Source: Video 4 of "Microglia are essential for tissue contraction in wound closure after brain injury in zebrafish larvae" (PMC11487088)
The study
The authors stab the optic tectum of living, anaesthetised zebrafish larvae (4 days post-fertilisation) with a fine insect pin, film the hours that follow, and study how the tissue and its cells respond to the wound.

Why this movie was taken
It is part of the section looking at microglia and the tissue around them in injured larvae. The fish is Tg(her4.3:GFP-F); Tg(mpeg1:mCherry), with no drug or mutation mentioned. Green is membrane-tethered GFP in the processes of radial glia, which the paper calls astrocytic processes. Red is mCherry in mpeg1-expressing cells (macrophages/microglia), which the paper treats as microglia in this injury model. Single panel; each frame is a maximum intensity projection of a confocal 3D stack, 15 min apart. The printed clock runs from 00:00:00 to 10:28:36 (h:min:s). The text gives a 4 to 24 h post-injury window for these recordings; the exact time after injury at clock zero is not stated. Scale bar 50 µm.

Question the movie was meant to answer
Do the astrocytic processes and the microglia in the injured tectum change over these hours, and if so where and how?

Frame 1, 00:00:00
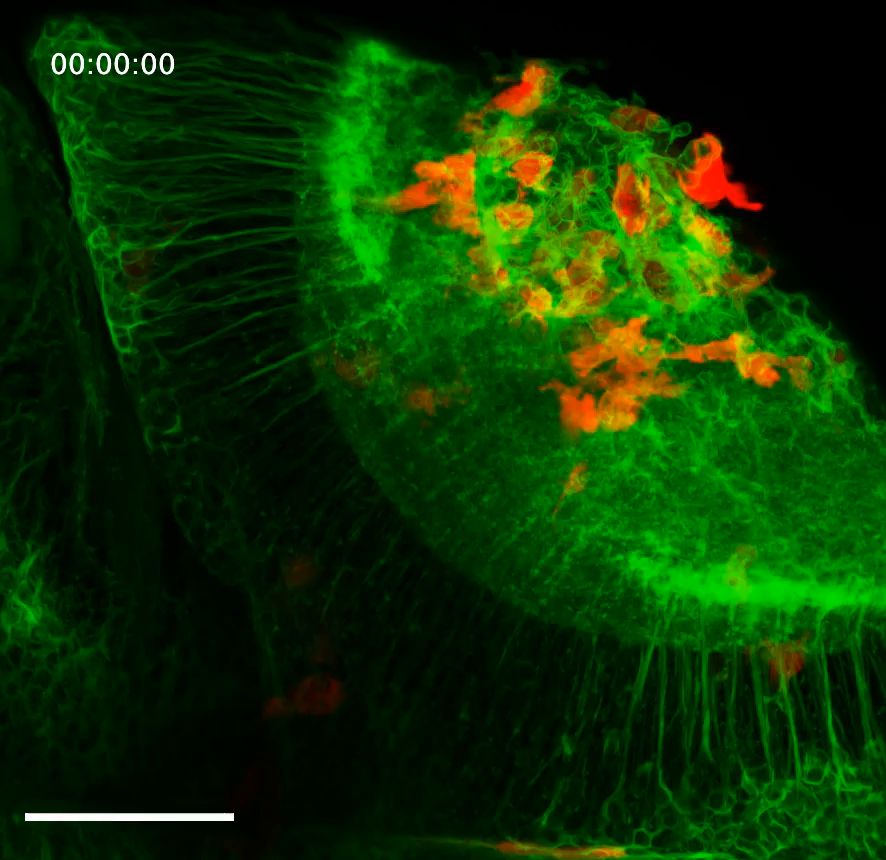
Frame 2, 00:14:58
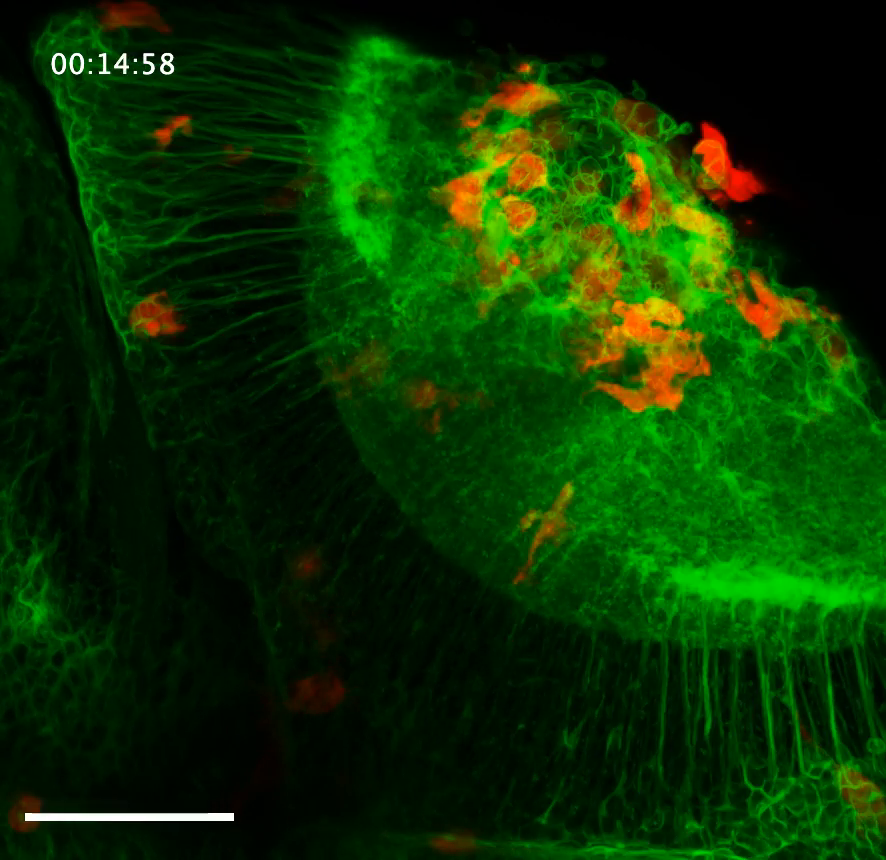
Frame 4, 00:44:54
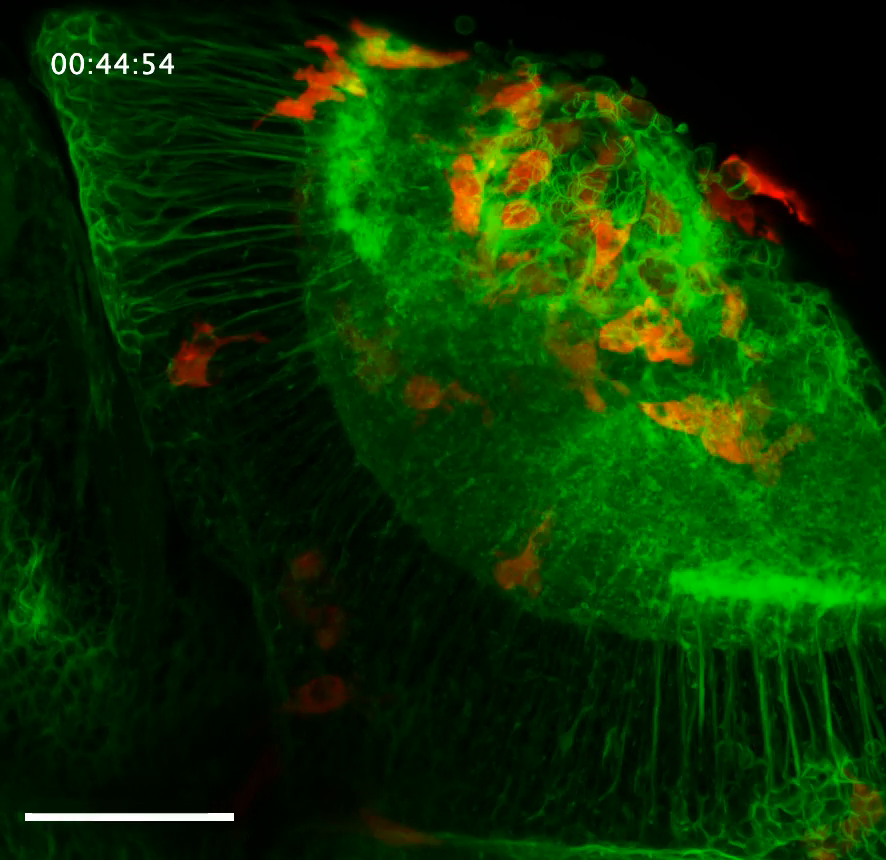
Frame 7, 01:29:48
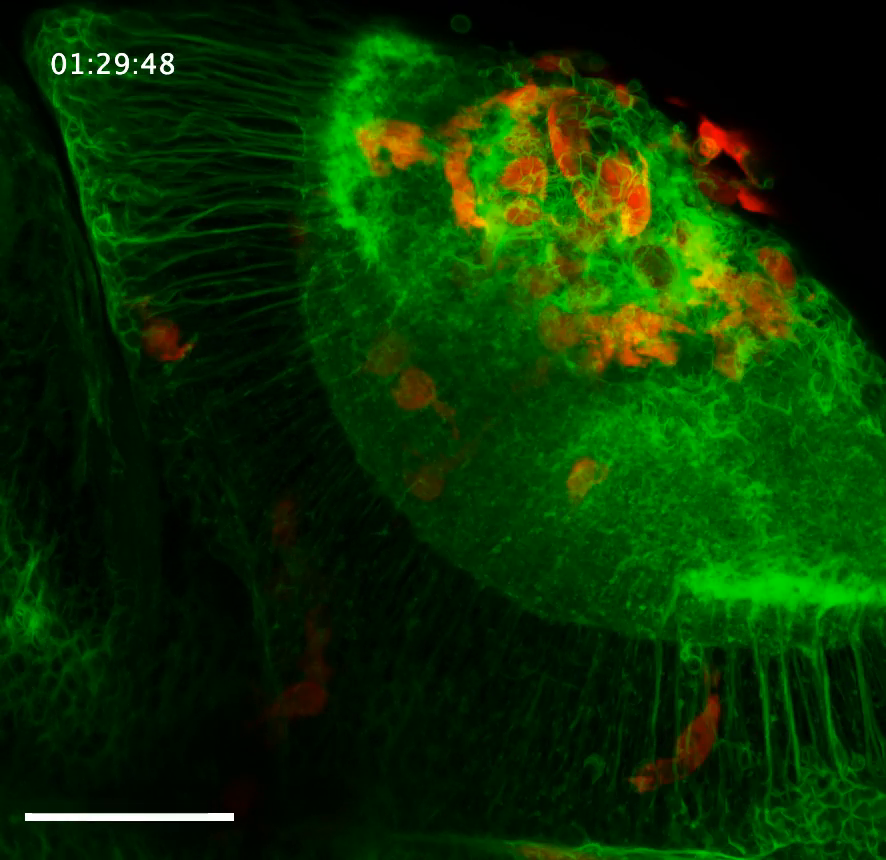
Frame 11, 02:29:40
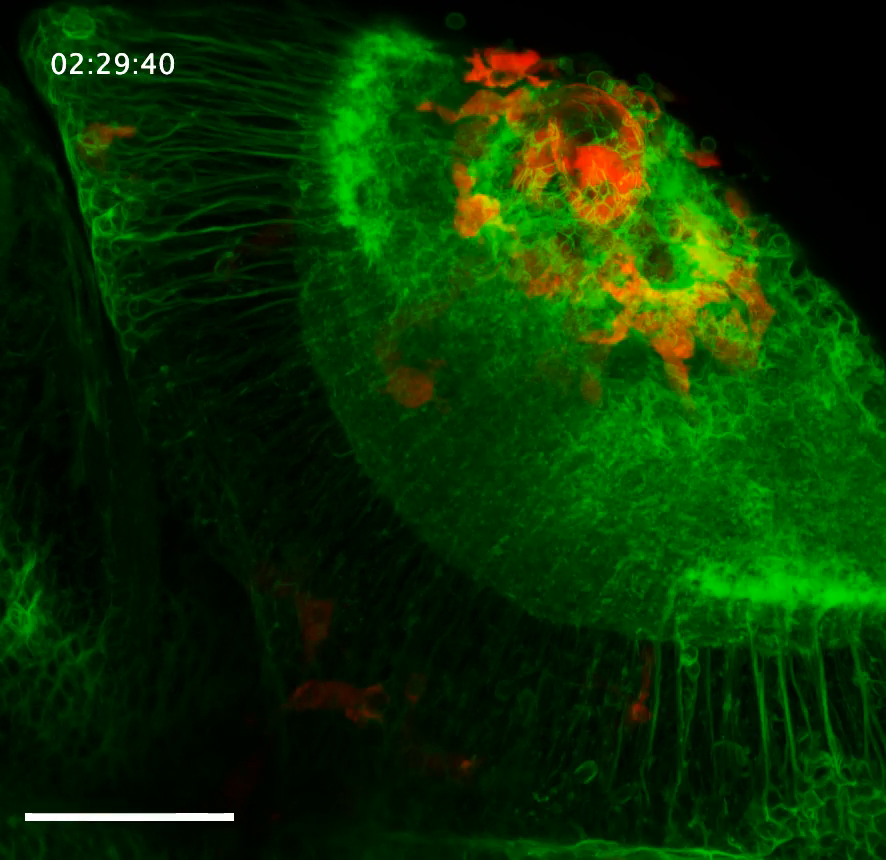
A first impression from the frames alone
Topology may be inverted: glial membrane seems to wrap mCherry-filled bodies. Seen: the two rounded, stationary microglia of frames 1-8 carry a net of GFP lines, and in frames 27-33 and 40 many rounded mCherry-positive bodies each appear bounded by a GFP line. Known: engulfed glial membrane should lie inside microglial cytoplasm. Inference: besides microglia eating glia, radial glial processes may ensheathe microglia or their fragments, perhaps holding them in place or clearing dying ones. The notes mostly read these compartments as phagosomes or debris.

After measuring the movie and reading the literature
Glial membranes border microglia; wrapping is not shown
In one wounded fish brain, fine glial membranes follow the borders of some immune cells, but glial rings enclose dark spaces as well as red ones, and a flattened movie cannot show whether glia wrap immune cells or merely touch them.

The decisive test cannot be made: which membrane is outside needs optical sections, and movie 4 is a maximum projection. No death marker is present either. What follows concerns two cells and 24 rings in one fish.

Seen: two compact microglia stay put for about two hours with fine glial membrane lines over and around them. The lines are denser on the contour than inside in 17 of 18 cell-frames, and A/B score somewhat above other wound bodies. Surface contact is the simplest account. The pattern of lines does not persist better than in random wound patches, and both cells deform or disperse by frames 10-12. Holding in place is untested.

Seen: among 24 hand-picked late rings, 8 enclose more red, 11 have more red outside and 5 are neutral. Red-filled rings alone are not clearly above chance (5.7 expected, p=0.21; 5.0 by time-shuffle, p=0.087). Yet the two kinds together are: 19 against 13.3, p=0.0075. That went against my earlier view that overlap explains everything. Green rings tend to follow red borders, with red on either side. The rings were picked by eye and partly repeat, so this is suggestive.

Two close-up movies show what such borders can be. In V5 a ring is nearly empty of red while a microglial process hugs its rim. In V7 a stable ring is empty while microglia lie outside it, and remains after they leave. V7 also shows a modest glial peak at a microglial edge, and V5 does not. These fit microglia moving among glia-lined compartments; the paper's Fig 1A legend says glial processes surround neurons. That this mesh produces the movie 4 rings is inferred.

Hollow rings might also be cells engulfed by microglia with their glial lining; frame 40 looks like that by eye. This sequence is filmed in zebrafish retina, where Mueller glia cup dying cells and hand them, with glial membrane, to microglia. The inverse, astrocytes engulfing microglial debris, is shown in mouse.

The source paper shows contact, pulling, knitting and recoil (Figs 5, 6, S4, S5, S7) and denser glial signal (Fig S6C), and shows rings in Fig 5C; I found no statement about wrapping.

Verdict: glia-microglia borders are real and ordinary. Whether any microglia is wrapped cannot be told from this movie; about 10%. The original stacks of A/B and of ring (534,194), frame 40, would settle it.

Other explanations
1. Microglia engulf dying cells already lined by glial membrane (red outside green). About 17% as the main cause. For: 11 of 24 rings have red outside; rimmed hollow in frame 40; green inclusions in microglia in V6 and V9; the sequence is filmed in zebrafish retina. Against: no death marker, no z-stack, and a hollow ring also fits a neighbour.
2. Glia ensheathe living microglia. About 8%. For: A/B contour enrichment; 8 red-filled rings. Against: red-filled count is p=0.21 or 0.09 by null used; no marked sheath in V5; A/B move off after about 2 h and their line pattern is no more stable than random wound patches. Holding in place is untested.
3. Glia engulf microglial fragments. About 3%. For: shown in mouse. Against: nothing here shows that red bodies are dead or fragments.
4. Pure projection overlap. About 2% as sole cause: the border match is above chance.
5. Bleed-through or saturation: very unlikely; channels differ in fine structure.

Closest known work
Nearest to the explanation: PMC10820749 (opened), zebrafish retina: Mueller glia form membrane cups round dying cells and pass them, with glial membrane, to microglia. Same: radial glia, membrane reporter, live microglia. Different: retina, no wound, and the wrapped cells are dying targets, not microglia.
Nearest to the claim: PMC7667883 (opened), mouse astrocytes surround and engulf microglial debris after ablation, shown by light-electron microscopy; PMC9592609 (opened), mouse astrocytes clear microglial debris, via C4b. Same inverted topology; different species and trigger.
PMC11487088 (source, opened): contact and traction only.
PMC3312890, PMC4553390: abstracts only.
Left as new if true: wrapping of microglia by radial glia in a live zebrafish wound. Nothing is established as new here.

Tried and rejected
First conclusion, that filled rings are mere projection overlap, was withdrawn after the absolute-index and time-shuffle tests. The idea that one V7 ring was red-filled in frame 3 and empty 25 s later was withdrawn: the frame-3 fit is too weak (contrast 3.5 versus 77 in frame 4). Automatic rings are a coarse tally only. A/B segmentation fails from frame 10. A GFP net carried with the cells was not found; the same measure does find stable fibres. V9 is single-plane, but the frames viewed show no wrapped microglia. The plane type of V5 and V7 is not stated in the passages read.

